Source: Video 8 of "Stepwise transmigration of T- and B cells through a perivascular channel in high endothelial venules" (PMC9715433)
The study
The authors use intravital confocal microscopy of the surgically exposed popliteal lymph node in living, anaesthetised mice to follow lymphocytes at high endothelial venules (HEVs). The HEV wall has endothelial cells and an outer sheath of fibroblastic reticular cells (FRCs), with a narrow perivascular space between them.

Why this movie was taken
It is part of the experiments imaging both lymphocyte types together. DsRed T cells (red; magenta-looking in the file) and GFP B cells (bright green) were injected intravenously, into a wild-type mouse according to the methods. Blue is anti-ER-TR7 antibody injected into the footpad, marking the FRC sheath. Faint green is FITC-dextran in the HEV lumen; endothelial cells are unlabelled and seen only as negative contrast. The host's own lymphocytes are unlabelled. Single panel, with Parenchyma and Lumen labelled. Each image is a 20-µm-thick maximum intensity projection, so cells at different depths can overlap. Stacks were taken every minute; the printed clock runs from 40 to 94 min. Scale bar 10 µm.

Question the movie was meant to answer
Where do labelled T cells and B cells cross the FRC layer, and how do the sites used by the two cell types compare?

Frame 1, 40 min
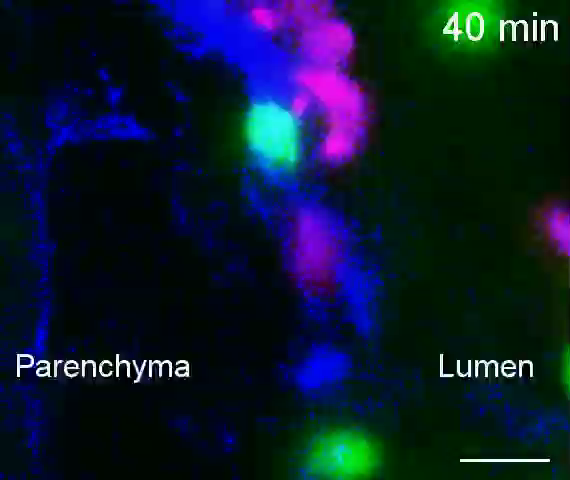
The high endothelial venule (HEV) is the gate through which blood lymphocytes enter the lymph node. From other work, naive T and B cells roll on HEV addressins by L-selectin, are arrested by chemokine-activated integrins such as LFA-1, crawl for a few minutes and cross the endothelium, often one after another at shared 'exit ramps' (PMC8487881). They then need a second, sometimes a third, passage to escape the wall (PMC6581778), the last being the fibroblastic reticular cell (FRC) sheath. That barrier is tested here: do cells leave anywhere, or through preferred exit sites, and do T and B cells share them?

At 40 min, entry is already under way. ER-TR7 outlines an uneven sheath, dense along one stretch and thin or patchy further along. Finer ER-TR7 strands across the parenchyma could be reticular network or the sheath of another vessel. Several T cells crowd on the luminal side of the dense stretch, probably within the endothelium or perivascular space, which the unlabelled endothelium leaves unresolved. One B cell overlaps the sheath where the dense stretch ends, and a dimmer T cell overlaps it slightly further along. Either could be crossing, but in a 20-µm projection overlap alone cannot prove it. The adjacent parenchyma holds no clear labelled cell, so later arrivals there should be traceable to their exit points.

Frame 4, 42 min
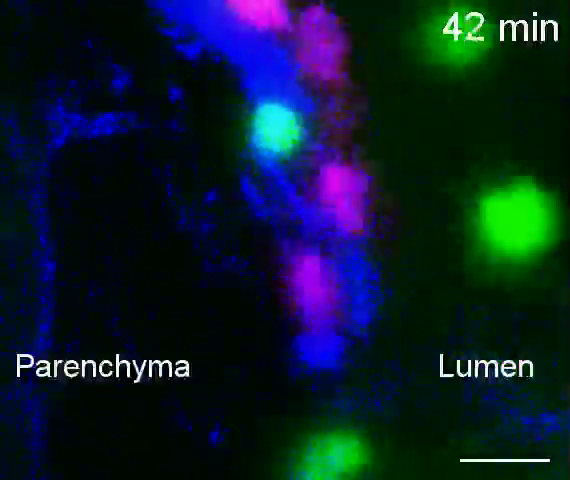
T cells are moving along the venule wall rather than going straight through it, as expected if they search for a permissive place to cross. The crowd beside the dense sheath loosens, and one T cell appears to advance about 8 µm in two minutes toward the patchier stretch. That crawling pace fits migration on the endothelium or in the perivascular space, although identities are uncertain in such a tight group. The T cell already overlapping the patchy sheath shifts about 4 µm the same way. It now lies between ER-TR7 patches with one flank facing the parenchyma, but has not separated from the sheath.

The B cell at the end of the dense stretch stays put and becomes more compact, so it may be paused or confined there. Another B cell, elongated and then round, appears in the lumen. Its presence in successive stacks, if it is one cell, suggests crawling on endothelium rather than free flow. No labelled cell has clearly entered the adjacent parenchyma.

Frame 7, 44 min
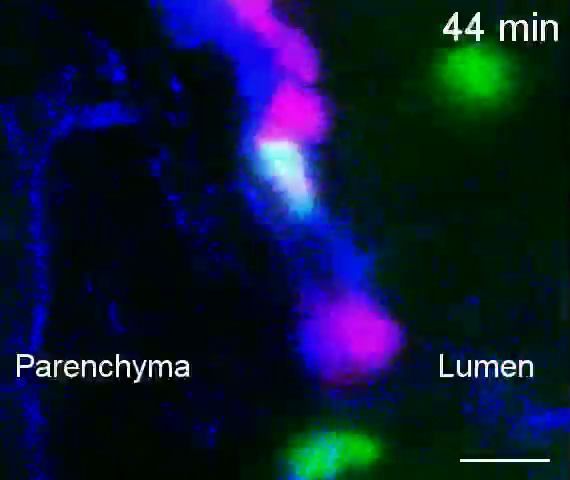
The B cell at the end of the dense sheath has started to move, so it was only briefly paused, not trapped as I suggested. It stretches along the ER-TR7 layer and advances about 5 µm in two minutes, which suggests it is squeezing along the narrow perivascular space.

T cells now converge on the same stretch. One overlaps the B cell's leading end at 43 min, and by 44 min DsRed and GFP coincide along much of the B cell, while another T cell sits directly behind it. They may be sharing a pocket or route, although cells stacked in depth would look the same. Whether ER-TR7 also lies there cannot be read, because T cells in this movie are displayed with signal in the ER-TR7 channel too.

The T cell at the patchy sheath gives no sign of exit: T-cell signal there shifts along the wall and lumenward, though a swap with a neighbour is possible. The large luminal B cell is gone by 43 min, probably released into flow or out of the imaged depth. No labelled cell has clearly reached the adjacent parenchyma.

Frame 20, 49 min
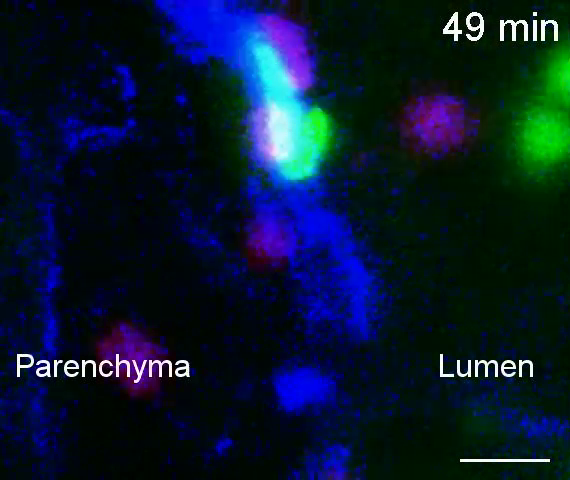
T cells now begin to cross the FRC sheath beside the B cells. The first is probably a dim T cell: faint DsRed lies on the parenchymal edge of the cluster at 46 min and some 4–5 µm further out at 47, and by 48 a dim T cell is about 15 µm deeper. So faint a signal, sampled once a minute, leaves the link between these sightings probable at best.

T cell #1, marked by the authors, is clearer. At 48 min it overlaps ER-TR7 just beyond the cluster; a minute and about 4 µm later it is a rounded body at the parenchymal edge, still touching the sheath. It probably squeezed through a local gap. A dim T cell slides back along the thin sheath toward this point at 46–47 min and may be the same cell, though one from the crowd is possible.

The B cell's advance was not sustained: it shifted back by 46 min while T-cell signal moved ahead of it. A second, elongated B cell then threads along the dense sheath and joins it. B and T cells now overlap close to T cell #1's exit, consistent with a shared site, but no B cell has clearly crossed. The brighter T cell from the patchy stretch slid onward along the wall, so thin ER-TR7 alone did not ensure exit.

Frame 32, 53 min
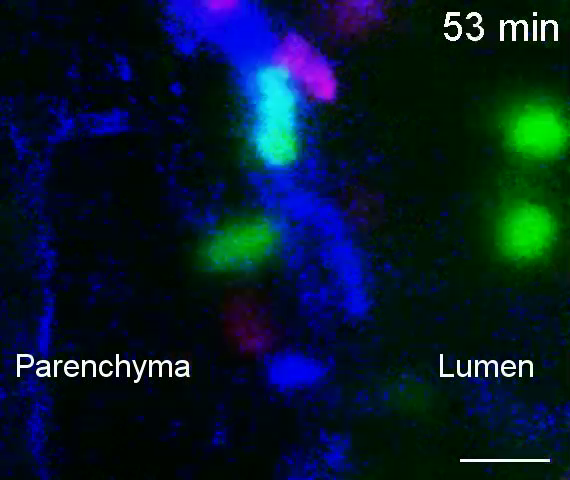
A B cell now completes its exit through the FRC sheath, close to where T cell #1 emerged, the strongest evidence so far that both types can share an exit site. At 50 min the two B cells still overlap ER-TR7 end to end. By 52 min B cell #1, marked by the authors, has its front beyond the sheath and its rear still overlapping it. A minute and about 5 µm later it lies in the parenchyma, roughly 3 µm from where T cell #1 first stood there. The first passage may have left a gap open, or this stretch may be a standing weak point; the movie cannot yet tell.

The second B cell stays at the sheath, and which of the pair left is uncertain. The T-cell signal overlapping them is gone by 52 min. T cell #1 left its exit point by 50 min and is not seen again with confidence. The deeper parenchymal T cell turns back toward the venule, moving about 3–6 µm per minute until it lies near the exit stretch at 52–53 min. Two luminal B cells shift only a few µm per minute, consistent with crawling on endothelium.

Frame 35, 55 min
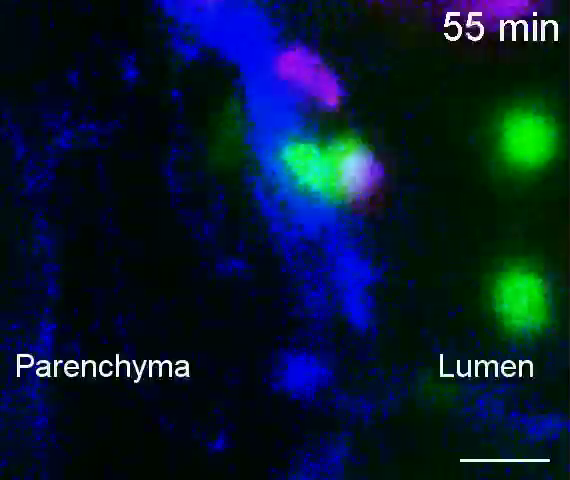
B cell #1 is now migrating freely in the parenchyma. It moves about 7 µm away from the exit site in one minute, then a dimmer B cell, probably the same one, appears some 9 µm on, beside the dense sheath's parenchymal face. Its path bends back along the venule, so crossing does not commit it to moving straight inward. The dimming suggests it is leaving the imaged depth. The parenchymal T cell is lost by 54 min.

The second B cell does not follow it out. It rounds up by 54 min, and by 55 min B-cell signal is two-lobed and shifted several µm lumenward, either one cell bending or a new B cell joining. A T cell brightens at the wall and overlaps it, so both types gather again near the exit site, without a crossing.

ER-TR7 shows no obvious lasting hole where B cell #1 left. Any gap may be small, reclosed or hidden in projection. The lower luminal B cell still crawls, about 6 then 3 µm per minute.

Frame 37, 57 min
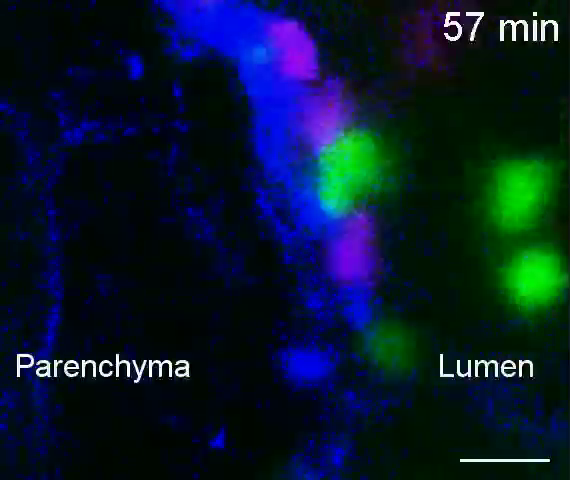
The B cell at the wall hesitates rather than crossing: by 56 min the lobe over the dense sheath is gone and one rounded body sits on the luminal side. This favours a single bending cell over a newly joined one. At 57 min it lengthens along the wall again, its tip touching ER-TR7, as if probing.

T cells remain mobile around it. The T cell overlapping it probably slides past, reappearing about 7 µm along the wall over the sheath's thinner end. However, another T cell appears behind the B cell, so identities could be swapped. The leading candidate has not emerged on the parenchymal side. A third T cell backs up about 3 µm, so movement in the wall is not one-way.

The two luminal B cells approach each other, moving a few µm per minute in opposite directions at 57 min, which suggests crawling rather than drift with flow. A dim B cell brightens beside the wall beyond the sheath's end. B cell #1 is no longer visible, and no new exit is seen.

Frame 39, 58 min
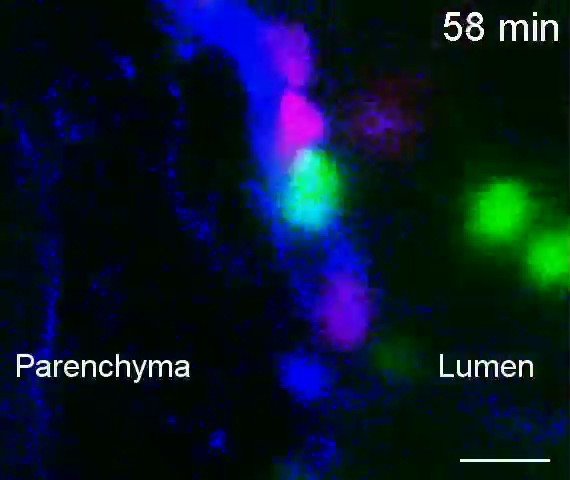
The B cell at the wall stops hesitating and presses into the FRC sheath, returning to the stretch that T cell #1 and B cell #1 used. It shifts about 4–5 µm toward the parenchyma, and GFP now overlaps ER-TR7 across most of its body rather than only at its tip. It may be entering the exit site, but no part of it clearly projects beyond the sheath, so this is engagement rather than a crossing.

A T cell closes in directly behind it, moving about 3 µm toward the sheath and brightening until the two touch, so both types again gather at the same stretch. The leading T cell instead travels about 7 µm further along the wall. It bypasses the shared site and still does not exit, consistent with crossing depending on local permissive sites.

The two luminal B cells each move about 3 µm in opposing directions, still consistent with crawling. A faint T cell appears near the wall on the luminal side, its origin uncertain.

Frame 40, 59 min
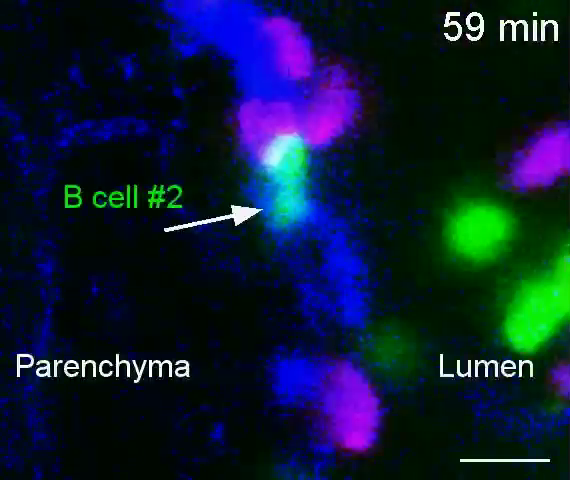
B cell #2, now marked by the authors, moves further into the FRC sheath at the stretch used by T cell #1 and B cell #1. It shifts about 3 µm toward the parenchyma and narrows into an elongated body overlapping ER-TR7 along most of its length, as expected of a cell squeezing through a tight gap. Its leading end approaches the parenchymal edge but has not separated, so exit is in progress.

The T cell behind it probably enters the same stretch, moving about 4 µm until DsRed spans the sheath and overlaps the B cell's rear. The faint luminal-side T cell probably moves in to take its place, though identities could be swapped. Both types therefore engage the site almost together. ER-TR7 looks weaker where they sit, but a depth shift could explain this, since a parenchymal strand also appears.

The bypassing T cell probably travels another 10 µm along the wall without exiting. In the lumen, one B cell elongates and a T cell arrives, so supply continues.

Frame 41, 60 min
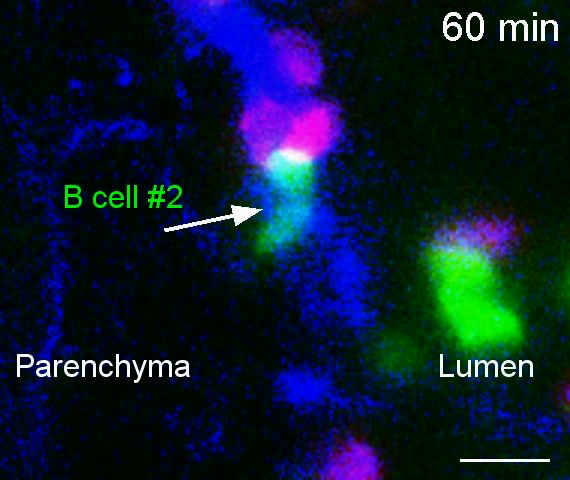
B cell #2 now pushes its leading end out of the FRC sheath, so its exit has gone from engagement to a partial crossing. The tip advances about 3 µm and bends toward the parenchyma, showing GFP with little ER-TR7 overlap, while the mid-body still overlaps the sheath. The rear follows by only about 2 µm, leaving the cell stretched. This fits a front that has cleared a tight gap while the bulkier rear, probably including the nucleus, still has to be pulled through.

T cells close up behind it. One stays in the sheath, while another moves about 3–4 µm to meet the B cell's rear, as if queuing for the same route, although depth overlap could mimic contact. The bypassing T cell probably slides another 7 µm along the wall without exiting.

In the lumen, one bent B-cell body replaces the two seen before: they may have come together, or one may have left. A dimmer T cell overlaps it, possibly the recent arrival.

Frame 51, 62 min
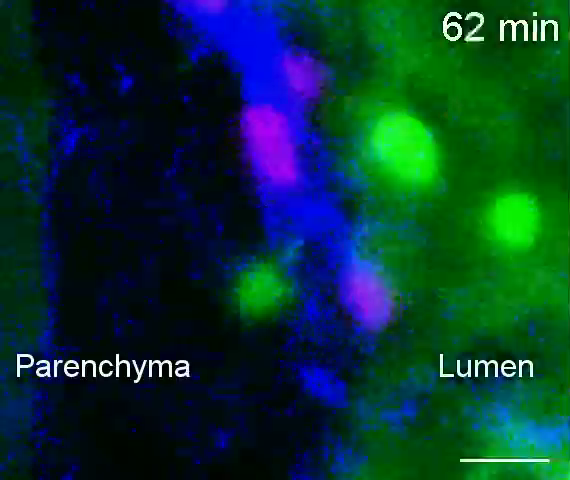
B cell #2 completes its exit through the FRC sheath, the second B cell to use the stretch near T cell #1's exit. By 61 min its bulk is rounded on the parenchymal side with a faint rear still in ER-TR7; by 62 min it has moved about 4 µm further, trailing a faint remnant toward the sheath. ER-TR7 again looks continuous behind it, so any gap is small or quickly closed.

A T cell fills the vacated spot at 61 min. At 62 min an elongated T cell lies along the sheath's parenchymal edge, perhaps the next to exit, though it could be the neighbouring T cell.

FITC-dextran now fills the lumen, probably a fresh dose, while the adjacent parenchyma stays dark: the wall passes cells without obvious leakage. Dextran also rises at the same minute beyond the far ER-TR7 strand, so that strand probably sheathes a neighbouring vessel.

The bent luminal body was probably two B cells, now separated. Another T cell has reached the wall, probably from the lumen.

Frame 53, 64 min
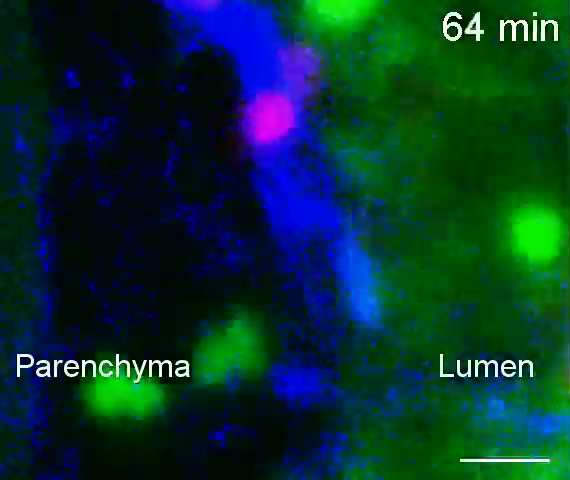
B cell #2 has left the venule wall and is migrating through the parenchyma. If followed correctly, it moves about 2 µm in the first minute and 5–6 µm in the next, running mostly along the venule, as B cell #1 did after its exit. A second B cell appears dimly ahead of it at 63 min, and by 64 min a bright one lies about 10 µm further in. This could be B cell #1 or another cell entering the imaged depth; no crossing was seen, so it cannot be counted as an exit here.

The elongated T cell does not follow. It shortens into a bright, round body, its centre shifting about 3 µm back along the dense sheath, so my suggestion that it was next to exit is not borne out yet. The T cell at the thinner stretch fades without emerging, probably leaving the imaged depth.

In the lumen, one B cell moves about 5 then 12 µm along the wall, possibly loosening its adhesion, while the other nearly stops, probably still attached.

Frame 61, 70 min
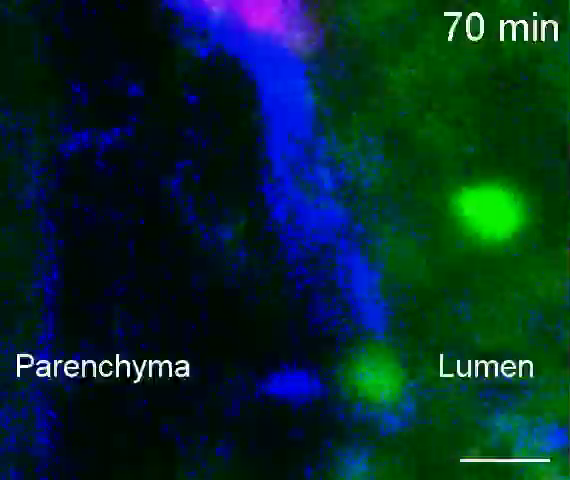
The two B cells in the parenchyma leave the HEV behind. B cell #2, if followed correctly, covers about 9 µm between 64 and 65 min, still running mostly along the venule, and both have left the field by 68 min. Neither turns back to the wall while in view.

T cells retreat from the shared exit stretch. The round T cell in the sheath dims by 66 min and is no longer distinct at 67 min. A new T cell appears on the luminal side, then moves about 9 µm in a minute to join another at the wall, probably crawling. By 69–70 min T-cell signal remains only further back along the dense sheath. No T cell emerges, so the earlier suggestion that the elongated one was next to exit finds no support.

A dim B cell appears at the sheath's thin end at 67 min and slides about 5 µm to a break in ER-TR7, where it slows without crossing. With no cells in it, the exit stretch still shows continuous ER-TR7. The luminal B cell creeps, then elongates and moves about 4 µm, probably still attached.

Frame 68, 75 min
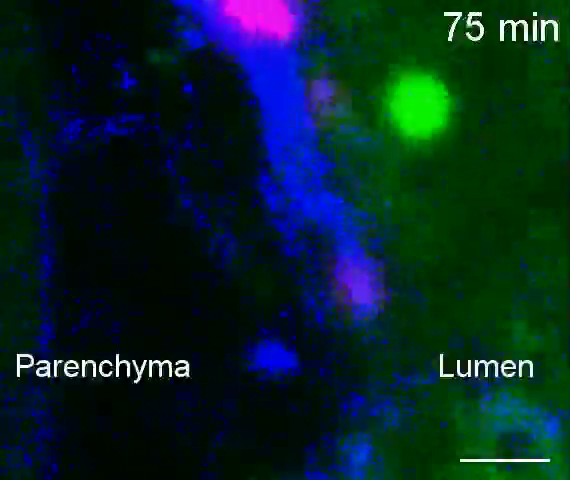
T cells take over the search of the wall, but no lymphocyte visibly crosses. A T cell enters the lumen view at 71 min and reaches the sheath's thin end by 73 min. It is seen midway and elongated at 72 min, so it covers about 8–9 µm per minute in two similar steps, as expected of one cell crawling on the endothelium. It then turns back about 6 µm along the sheath by 74 min, and moves only 1–2 µm by 75 min, dimming and narrowing where it overlaps the ER-TR7 layer. It is probably entering the perivascular space or sheath, though a depth change could look similar.

Along the dense stretch, a bright T cell stays at the wall while a dimmer one becomes distinct on its luminal side. The luminal B cell advances unevenly, about 2–5 µm per minute, consistent with crawling on endothelium.

The dim B cell at the sheath break is lost by 72 min with no visible exit. It is not the bright B cell that passes through the parenchyma at 71–74 min, since both are present at 71 min; that cell's entry point is unseen.

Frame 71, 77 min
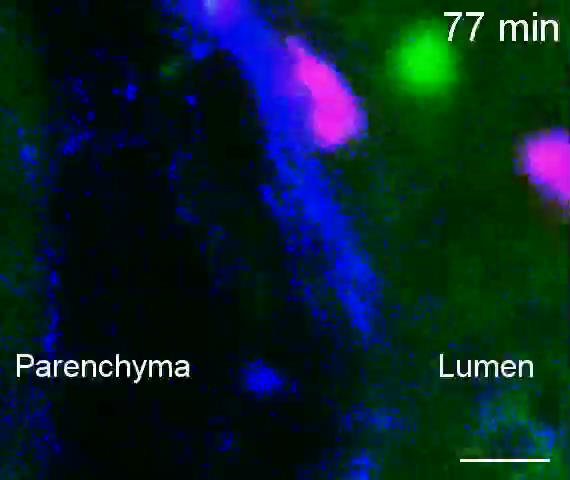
A T cell switches from holding position to crawling along the HEV wall, which takes it back toward the stretch used for the earlier exits. At 75 min it sits on the dense sheath. By 76 min it extends a tapered tip about 4 µm along the luminal face, and by 77 min its body has followed, about 9 µm in that minute. Its broad front and narrow rear suggest active, polarised migration, probably on or beneath the endothelium. It lies against ER-TR7 rather than through it, so it has not crossed. Dim T-cell signal stays behind in the sheath, probably from a second cell.

The T cell at the thin end is gone by 76 min without appearing in the parenchyma. My suggestion that it was entering the sheath is therefore unconfirmed; it may have backed away or left the imaged depth. ER-TR7 looks continuous there afterwards.

Another T cell appears in the lumen at 77 min, so supply continues. The luminal B cell moves about 3 then 2 µm, still consistent with slow crawling.

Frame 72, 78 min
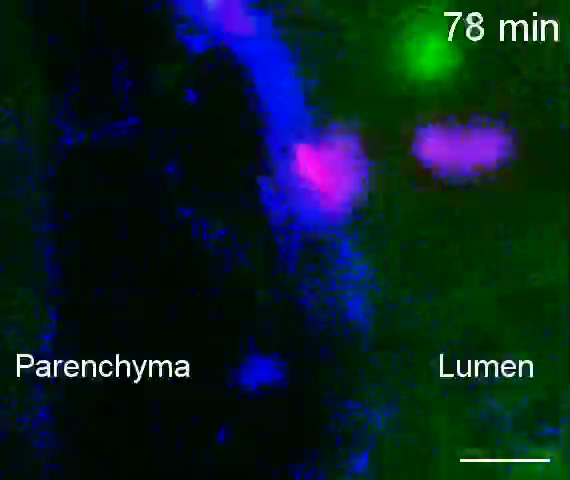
The crawling T cell reaches the end of the dense sheath, near the stretch used by the earlier exits, and changes from travelling along the wall to pressing against it. Its body moves about 8 µm in the minute, close to its previous pace, but it loses its tapered shape and rounds up. Its brightest DsRed now lies on the sheath side, overlapping the ER-TR7 layer, while a dimmer bulk remains lumenward. This may be a cell starting to push into a permissive spot, although two T cells stacked in depth could look the same. Nothing projects into the parenchyma, so it has not crossed.

The T cell that entered the lumen view moves about 10 µm toward the wall and lies elongated along that direction. It is probably attached and crawling, since free flow would carry it away between stacks. The luminal B cell shifts only about 1 µm and dims, probably still adherent but slipping in depth.

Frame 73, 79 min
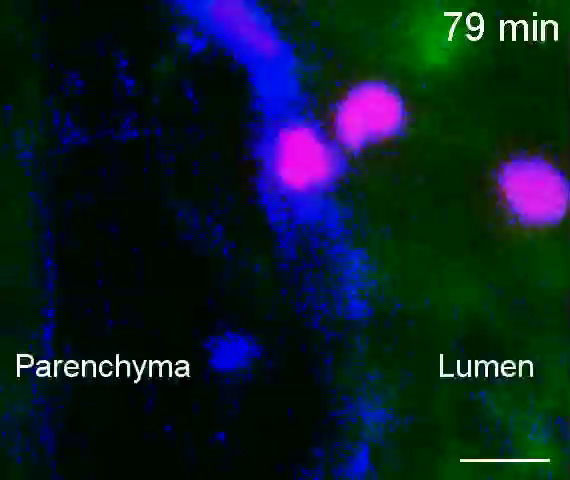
The T cell at the wall now settles into the FRC sheath at the stretch used by the earlier exits, a step beyond pressing against it. Its centre shifts about 3 µm toward the parenchyma, and it becomes a compact, bright body with ER-TR7 on both flanks. It is probably lodged in the sheath or a pocket just beneath it, but its leading edge still lies within ER-TR7, so it has not crossed.

A second T cell comes up behind it, extending a short point toward the wall. It is probably the elongated luminal cell, which would have moved about 11 µm, close to its previous pace. In that case the T cell further out in the lumen is new. Alternatively, the dimmer bulk seen at the wall was a separate cell that has backed off. Either way, T cells gather here as they did around B cell #2.

The luminal B cell barely moves but fades further, probably slipping out of the imaged depth.

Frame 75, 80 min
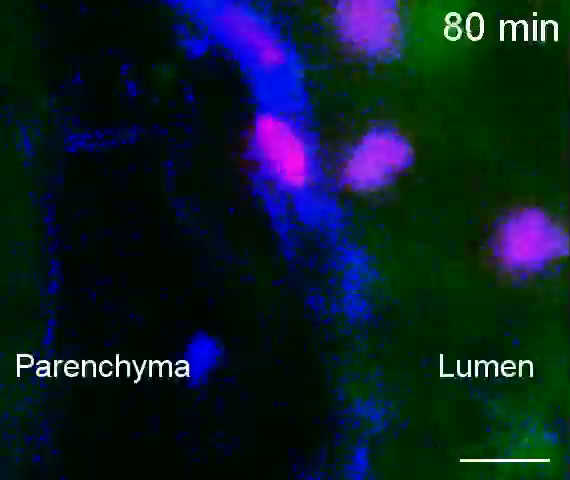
The T cell lodged in the FRC sheath works deeper into it, at the stretch used by the earlier exits. Its centre moves about 2–3 µm toward the parenchyma, and it narrows from a compact body into a slanted one roughly 8 µm long and 3 µm wide. Its leading flank comes flush with the parenchymal edge of the sheath but not past it, while dense ER-TR7 now lies on its luminal side. That deformation is expected of a cell forcing its bulk into a tight space, either straight through the layer or along a cleft within it, so this is engagement rather than exit.

The T cell behind does not follow it in. If it is the same cell, it slides about 5 µm along the wall, its tapered end still facing the sheath. The outer T cell moves a similar distance the same way, consistent with crawling along the endothelium. Both dim, probably shifting in depth. Another T cell enters the luminal view, and faint T-cell signal persists further back in the dense sheath.

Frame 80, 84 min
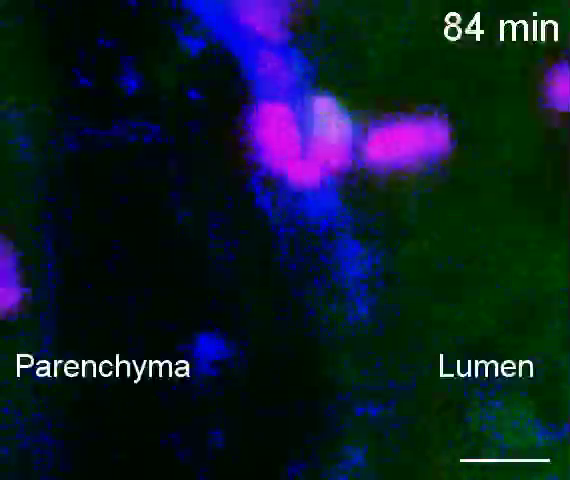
The T cell in the FRC sheath stalls instead of finishing its exit, while other lymphocytes gather behind it at the shared stretch. After slipping back about 2 µm along the sheath by 81 min, it holds its place with its outer flank at the parenchymal edge.

A T cell from further out in the lumen probably reaches it by crawling along the endothelium, covering roughly 8–13 µm per minute and changing shape. By 84 min DsRed forms a V around a wedge of ER-TR7, as if this follower has pushed its front into the sheath beside the first cell's rear, though overlap in depth could join them. A B cell brightens on the luminal side by 83 min and then overlaps the follower, so both types again converge here. Another elongated T cell closes in behind, about 8 µm in the last minute.

Beyond the far ER-TR7 strand, T-cell signal appears at 82 min and changes place by about 9 and then 20 µm, either one fast cell or different cells passing, probably in the neighbouring vessel; no exit here is linked to it.

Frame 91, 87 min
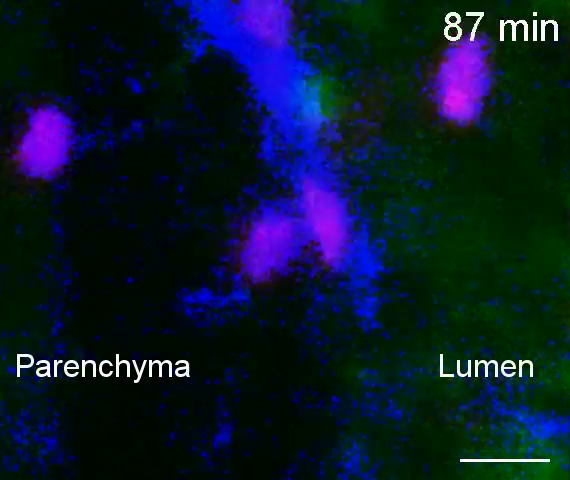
T cell #2, now marked by the authors, exits through the FRC sheath, so the same stretch has now passed both marked T cells and both marked B cells. At 85 min T-cell signal at the stretch forms one mass with the follower and the T cell closing in behind. By 86 min three T cells can be told apart, with T cell #2 bulging at the parenchymal edge. It then moves about 5 µm in a minute into the parenchyma, to within about 3 µm of where T cell #1 and both B cells first stood outside the sheath. If T cell #2 is the stalled cell, it slid about 9 µm along the wall before leaving, so it held at one point and exited at another; tracking through the cluster is too uncertain to exclude that the follower overtook it.

The other T cell beside it narrows and stays in line with the sheath, with ER-TR7 at both its ends, its side nearly touching T cell #2. It may be next in the same gap but has not crossed. The third T cell is no longer visible by 87 min. The B cell does not follow, remaining dim on the luminal face of the dense sheath, so gathering at a shared site does not ensure passage.

